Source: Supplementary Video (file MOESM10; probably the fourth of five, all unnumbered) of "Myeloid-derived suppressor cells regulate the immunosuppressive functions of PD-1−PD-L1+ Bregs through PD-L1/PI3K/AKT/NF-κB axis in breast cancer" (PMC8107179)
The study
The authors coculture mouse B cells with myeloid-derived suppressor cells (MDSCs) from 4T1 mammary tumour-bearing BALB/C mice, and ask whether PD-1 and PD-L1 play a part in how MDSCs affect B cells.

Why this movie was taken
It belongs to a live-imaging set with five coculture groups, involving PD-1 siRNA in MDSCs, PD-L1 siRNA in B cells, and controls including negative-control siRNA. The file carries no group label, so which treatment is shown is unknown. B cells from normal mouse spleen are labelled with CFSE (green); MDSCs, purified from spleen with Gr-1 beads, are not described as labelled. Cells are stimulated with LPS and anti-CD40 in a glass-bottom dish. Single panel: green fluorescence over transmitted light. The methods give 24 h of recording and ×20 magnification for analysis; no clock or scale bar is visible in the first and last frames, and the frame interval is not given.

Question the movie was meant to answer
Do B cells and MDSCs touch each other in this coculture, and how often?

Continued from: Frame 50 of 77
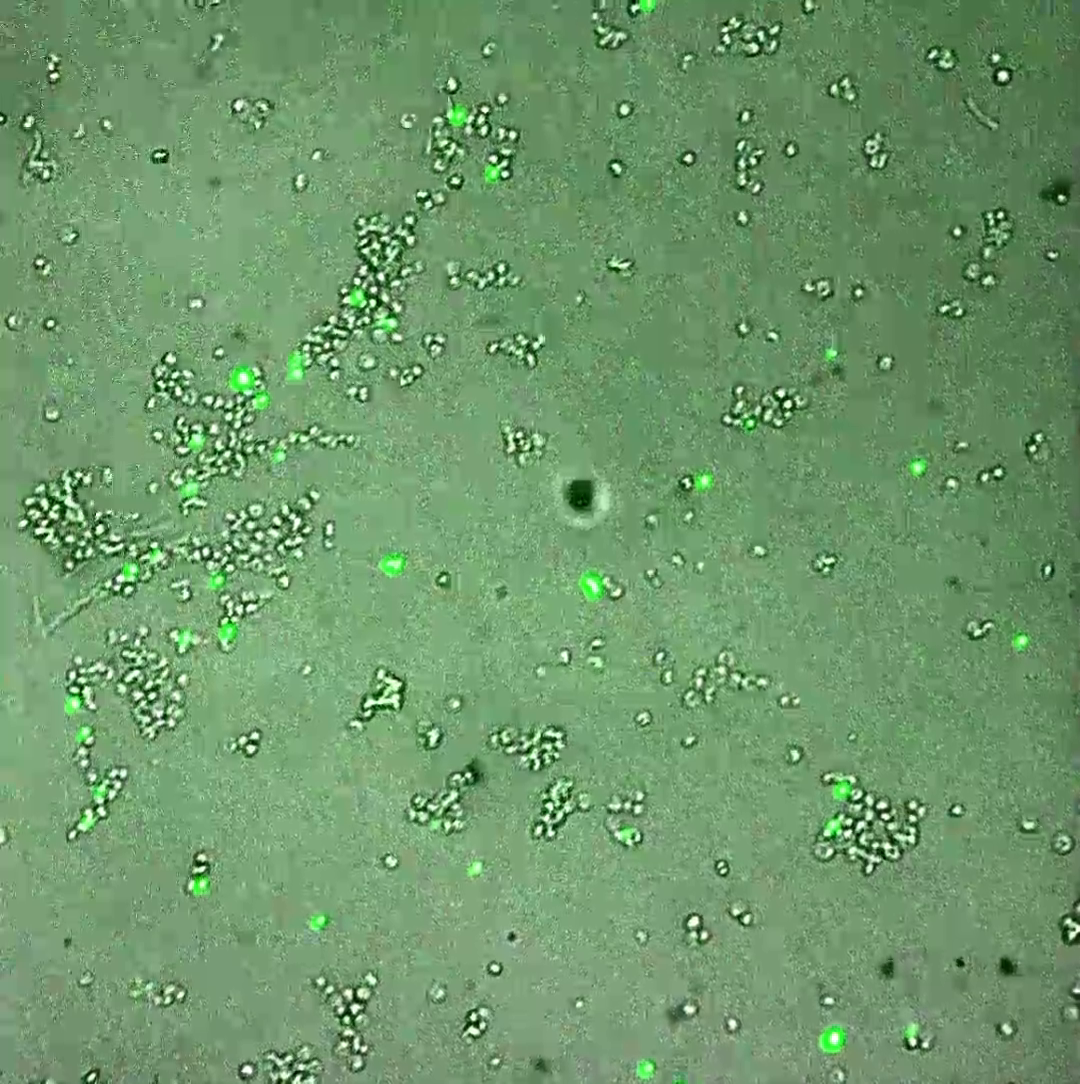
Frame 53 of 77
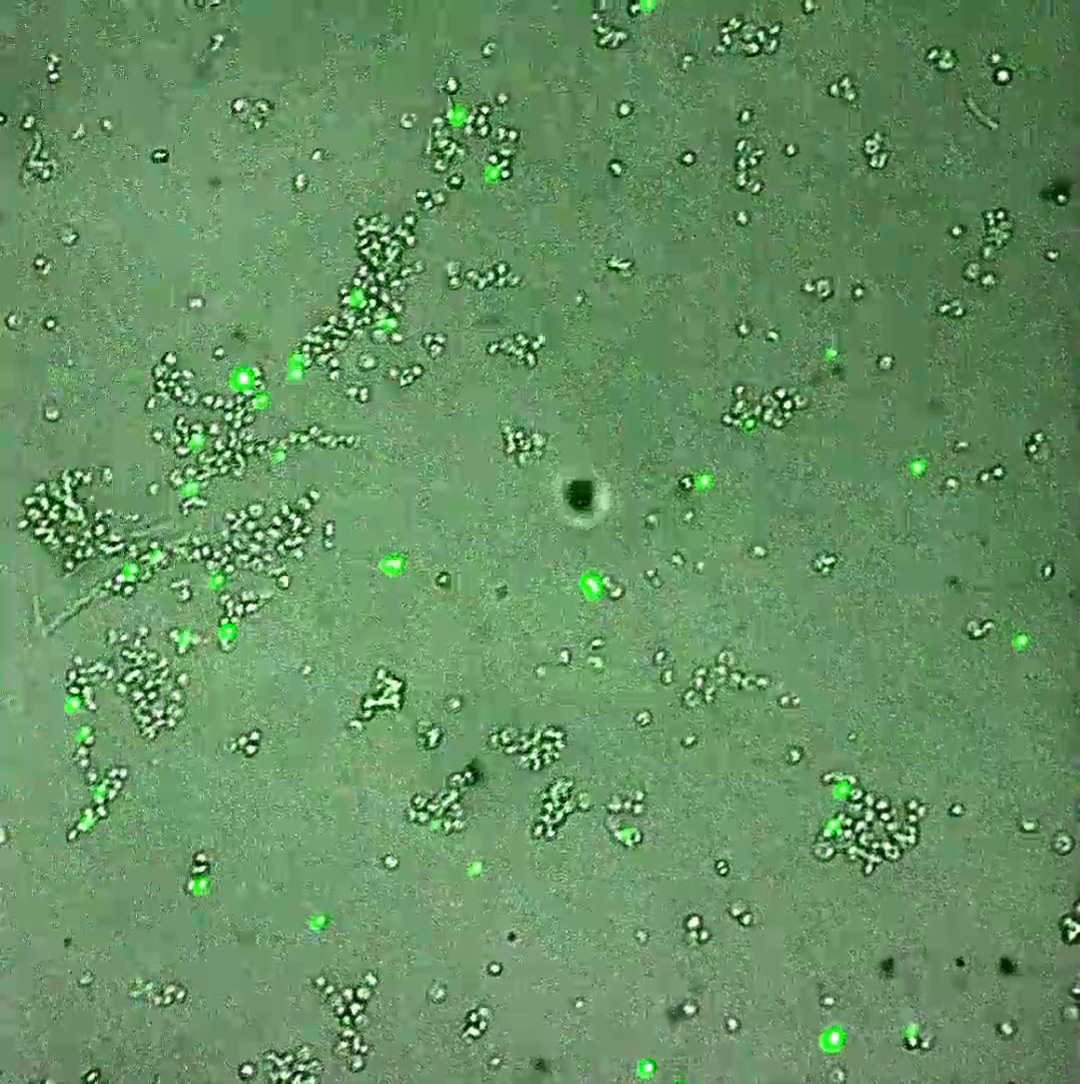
The coculture does not visibly change: CFSE-labelled B cells keep their unlabelled neighbours, isolated ones stay alone, and the labelled pair remains at the chain tip. I see no joining, separation or division.

The stable clusters do show that the unlabelled cells can aggregate without B cells, since several compact groups contain no visible CFSE signal. If these are mostly MDSCs, they probably adhere to one another. In other settings, activated myeloid cells clump through β2 integrins, and leftover Gr-1 antibody or beads from purification could also link them, although simple settling remains possible. A B cell inside a cluster may therefore have been caught up in MDSC-to-MDSC clumping rather than bound to an MDSC through its own receptors. Contact counts would need comparison with chance mixing at this cell ratio before they could speak to PD-1/PD-L1.

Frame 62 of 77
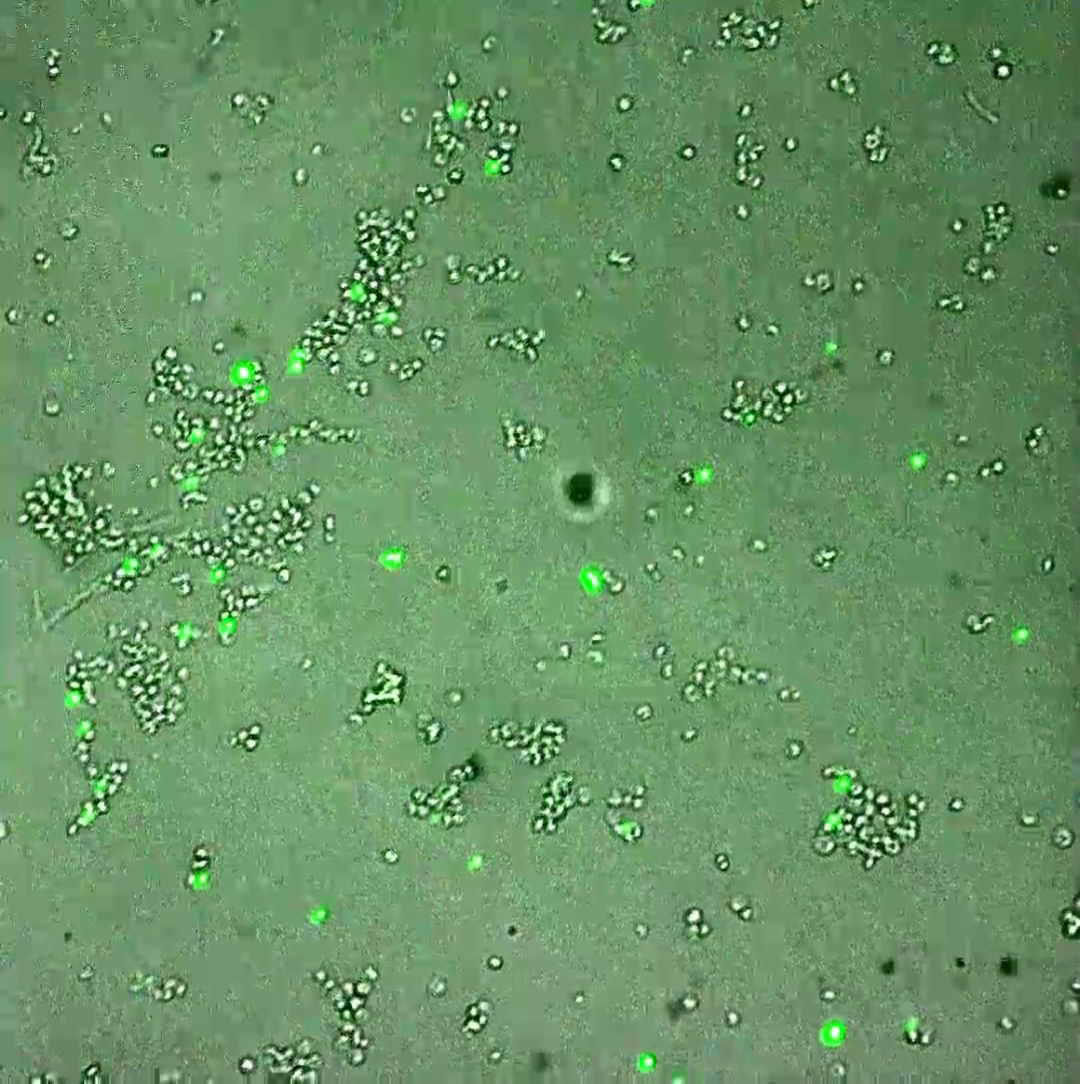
The coculture does not visibly change: CFSE-labelled B cells keep their unlabelled neighbours, at least half a dozen isolated ones stay alone, and the labelled pair remains at the chain tip. I see no joining, separation or division. Cells and clusters shift together by a small amount while a few dark specks, presumably on the optics, stay fixed, which supports dish drift over crawling.

The isolated B cells serve as an internal comparison for those inside clusters. Both groups retain their CFSE and neither visibly fragments, so lying beside presumed MDSCs causes no obvious loss of B cells in this recording. In other systems, MDSCs mostly suppress lymphocyte division, cytokine or antibody output, and can also promote apoptosis; the first effects would be invisible here and early apoptosis could be missed. The equal survival of dye therefore argues only against rapid, contact-dependent lysis, and leaves PD-1/PD-L1 signalling untested.

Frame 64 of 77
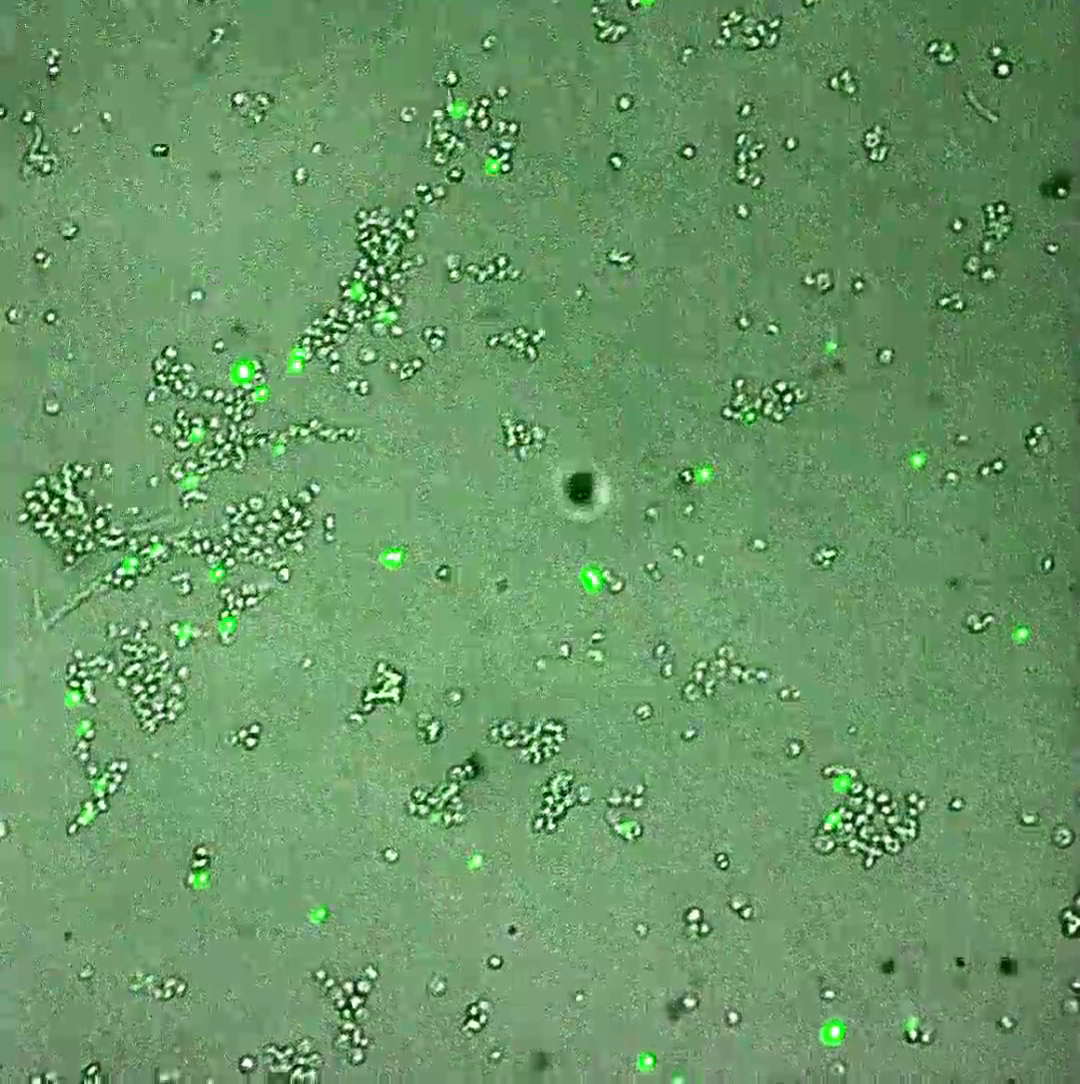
The coculture does not visibly change: CFSE-labelled B cells keep their unlabelled neighbours, isolated ones stay alone, and the labelled pair remains at the chain tip. I see no joining, separation or division.

Where the B cells sit within the settled groups hints at how the groups may have formed. Several lie at the margins, including the two on one side of the large compact cluster away from the main chain, and they move neither inward nor off. Presumed MDSCs may have clumped first and B cells settled against them later, or weaker adhesion may have left B cells outside. Chance is just as plausible, because B cells are few and small clusters are mostly edge. Either way, this sorting would predate the recording, so the still margins cannot show whether PD-1/PD-L1 holds the B cells there.

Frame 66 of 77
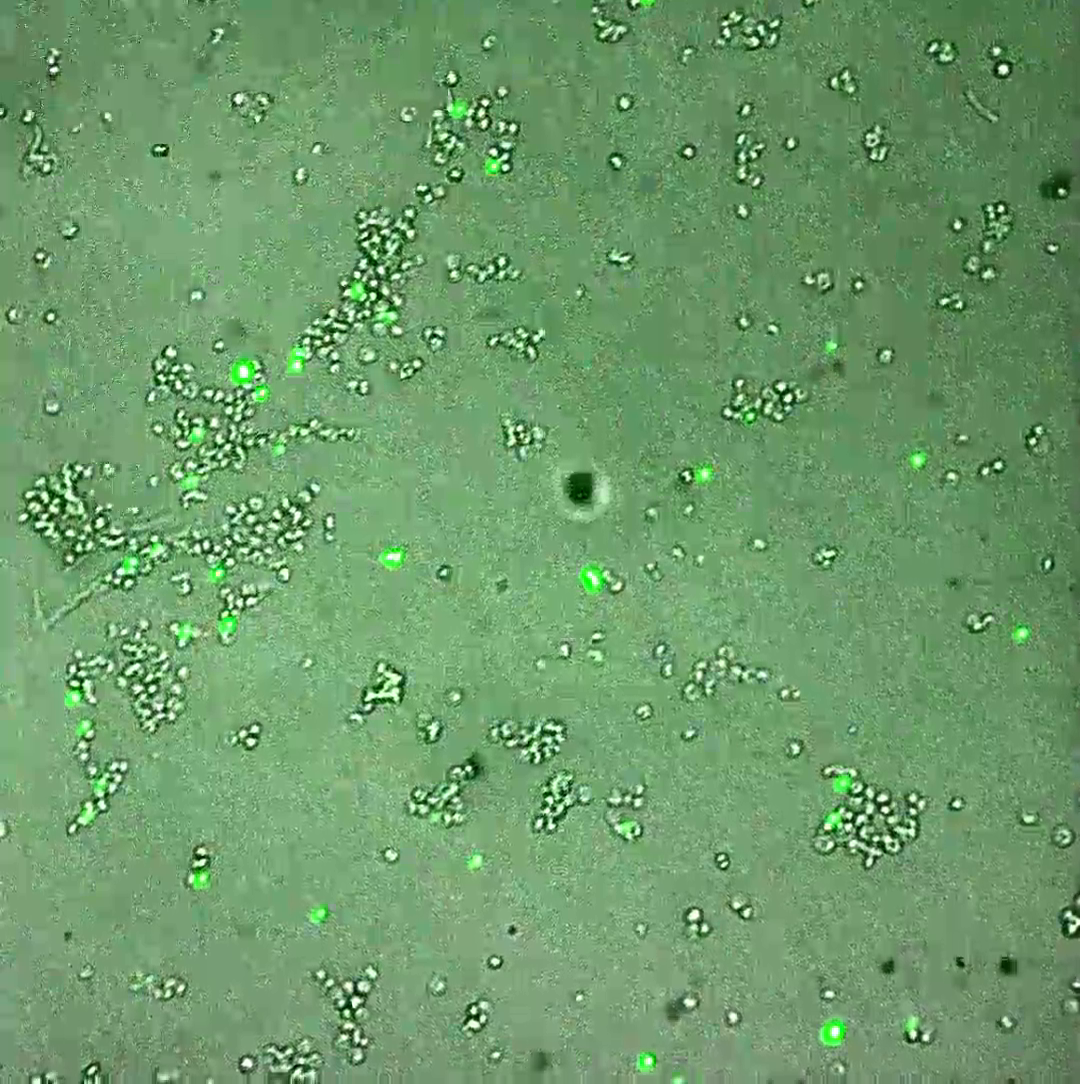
The coculture does not visibly change: CFSE-labelled B cells keep their unlabelled neighbours, isolated ones stay alone, and the labelled pair remains at the chain tip. I see no joining, separation or division.

The B cells that each sit beside one unlabelled cell, away from the crowd, give the simplest view of a contact. Neither partner visibly flattens or spreads against the other, and the shared edge does not widen. In other systems, lymphocytes forming a firm synapse often stop crawling and spread over the partner within minutes, through integrins and actin remodelling. The absence of spreading here fits passive touching or weak adhesion, but a synapse completed before recording would also look constant, and a small contact zone cannot be resolved. These pairs therefore count as lasting neighbours, with no sign of a contact being built or strengthened through PD-1/PD-L1 or any other receptor.

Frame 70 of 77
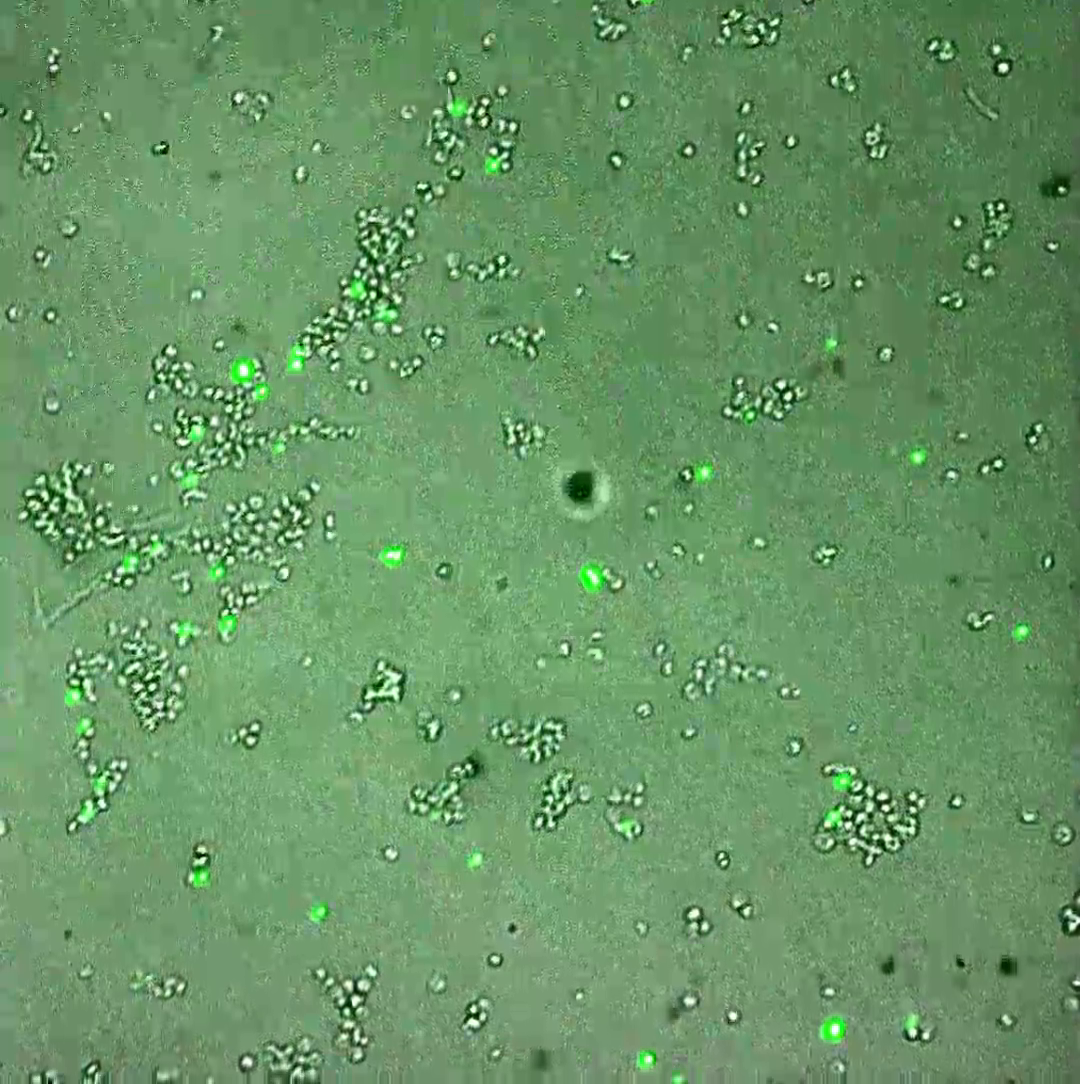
The coculture does not visibly change: CFSE-labelled B cells keep their unlabelled neighbours, isolated ones stay alone, and the labelled pair remains at the chain tip. B cells and unlabelled cells share the same tiny displacement, so this is drift again. I see no joining, separation or division.

The timing of these contacts also limits what PD-1/PD-L1 could have done. In other cultures, LPS and CD40 signalling raise PD-L1 on B cells and myeloid cells over hours to a day. If the movie spans 24 h, nearly 22 h have passed, so extra receptor pairs might be expected by now, yet no new partners are gained. The contacts visible here were in place at the start, so none needed receptors made during recording, although baseline PD-1 or PD-L1 could have contributed earlier. A recording too short for induction would look the same.

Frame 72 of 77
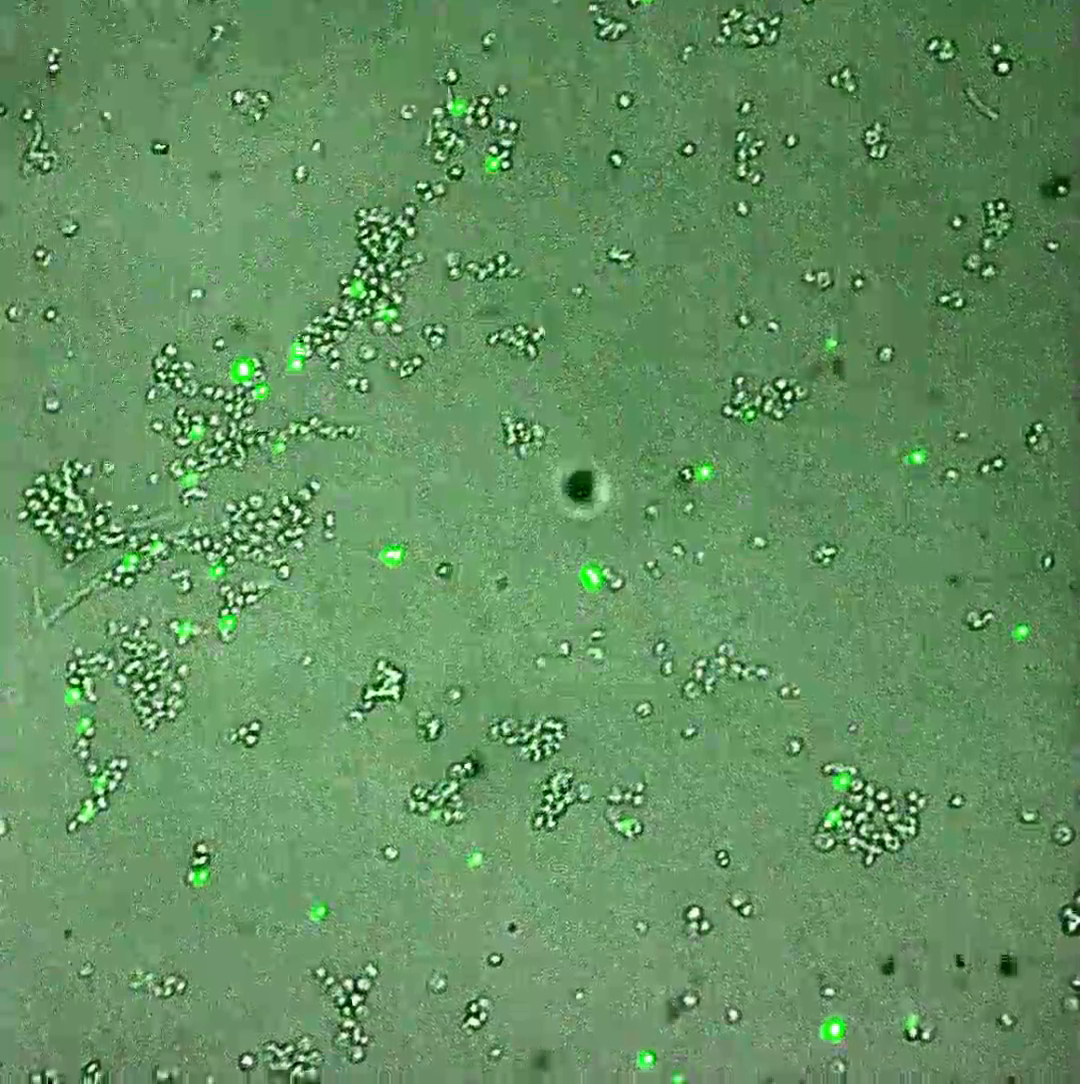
The coculture does not visibly change: CFSE-labelled B cells keep their unlabelled neighbours, isolated ones stay alone, and the labelled pair remains at the chain tip. I see no joining, separation or division.

The dye also stays within the B cells, since no unlabelled neighbour clearly becomes CFSE-positive, even beside the brightest ones. In other systems, myeloid cells engulf dying lymphocytes, and closely apposed immune cells can strip membrane fragments from each other. Whole-cell engulfment should leave a presumed MDSC carrying a CFSE-bright body, and none appears here, so these contacts show no sign of ending in uptake. Small fragments would escape notice, because CFSE mostly marks intracellular proteins and glare hides the cells nearest the brightest signals. The lasting contacts therefore still look like passive adjacency or weak adhesion, and whether PD-1/PD-L1 is engaged cannot be told.

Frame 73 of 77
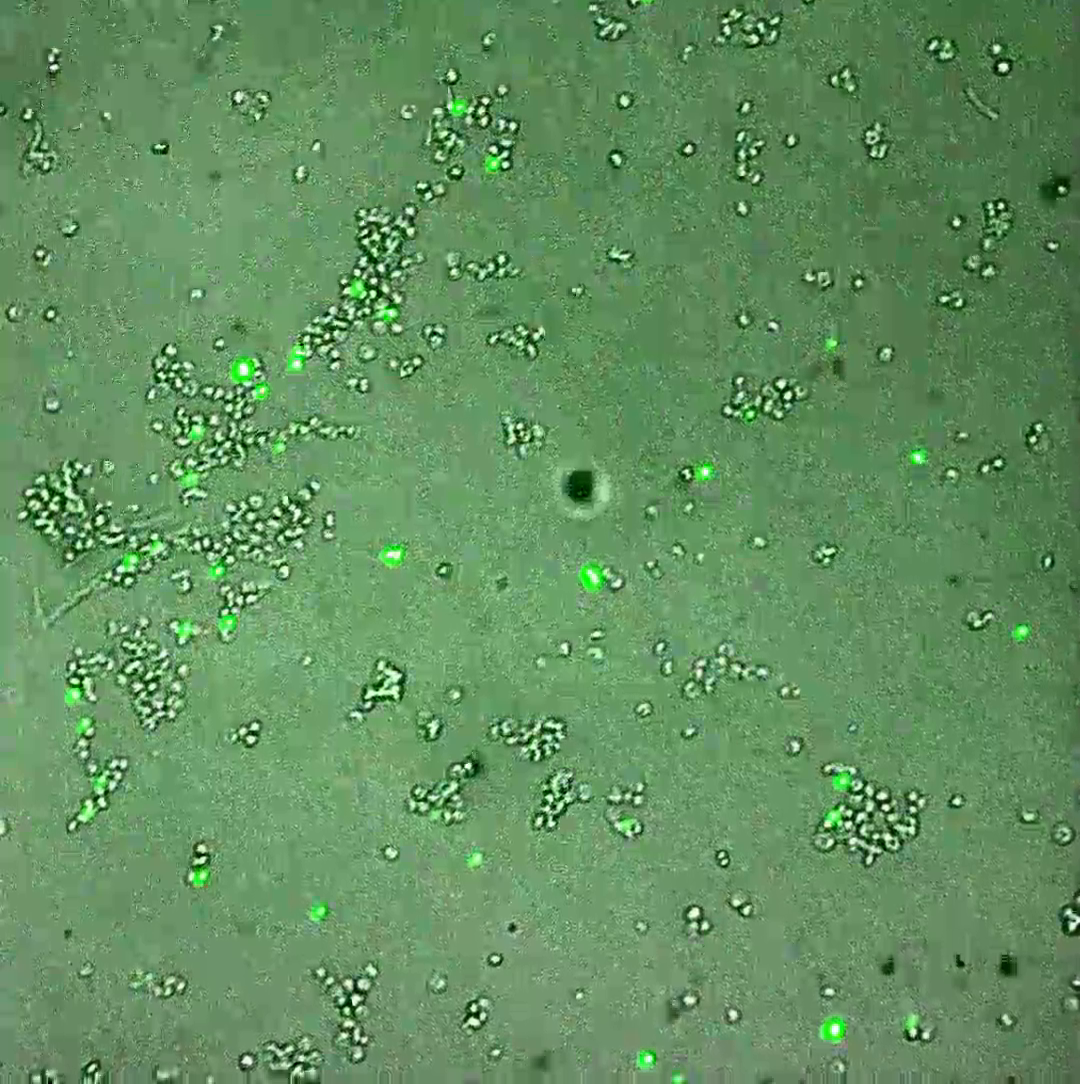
The coculture does not visibly change: CFSE-labelled B cells keep their unlabelled neighbours, isolated ones stay alone, and the labelled pair remains at the chain tip. I see no joining, separation or division.

The isolated B cells also show no sign of preparing to move. In other settings, a crawling lymphocyte polarises, pushing out an actin-rich front and trailing a narrow rear, often before it travels far. Here the lone B cells stay compact. One looks marginally rounder than before, but the difference is no larger than image flicker, and fine protrusions would not be resolved. The lack of new contacts therefore probably begins with B cells that are not polarised to search, rather than with searching cells that meet MDSCs and fail to bind. Without such encounters, the movie cannot show whether PD-1/PD-L1 changes how readily a meeting becomes a contact.

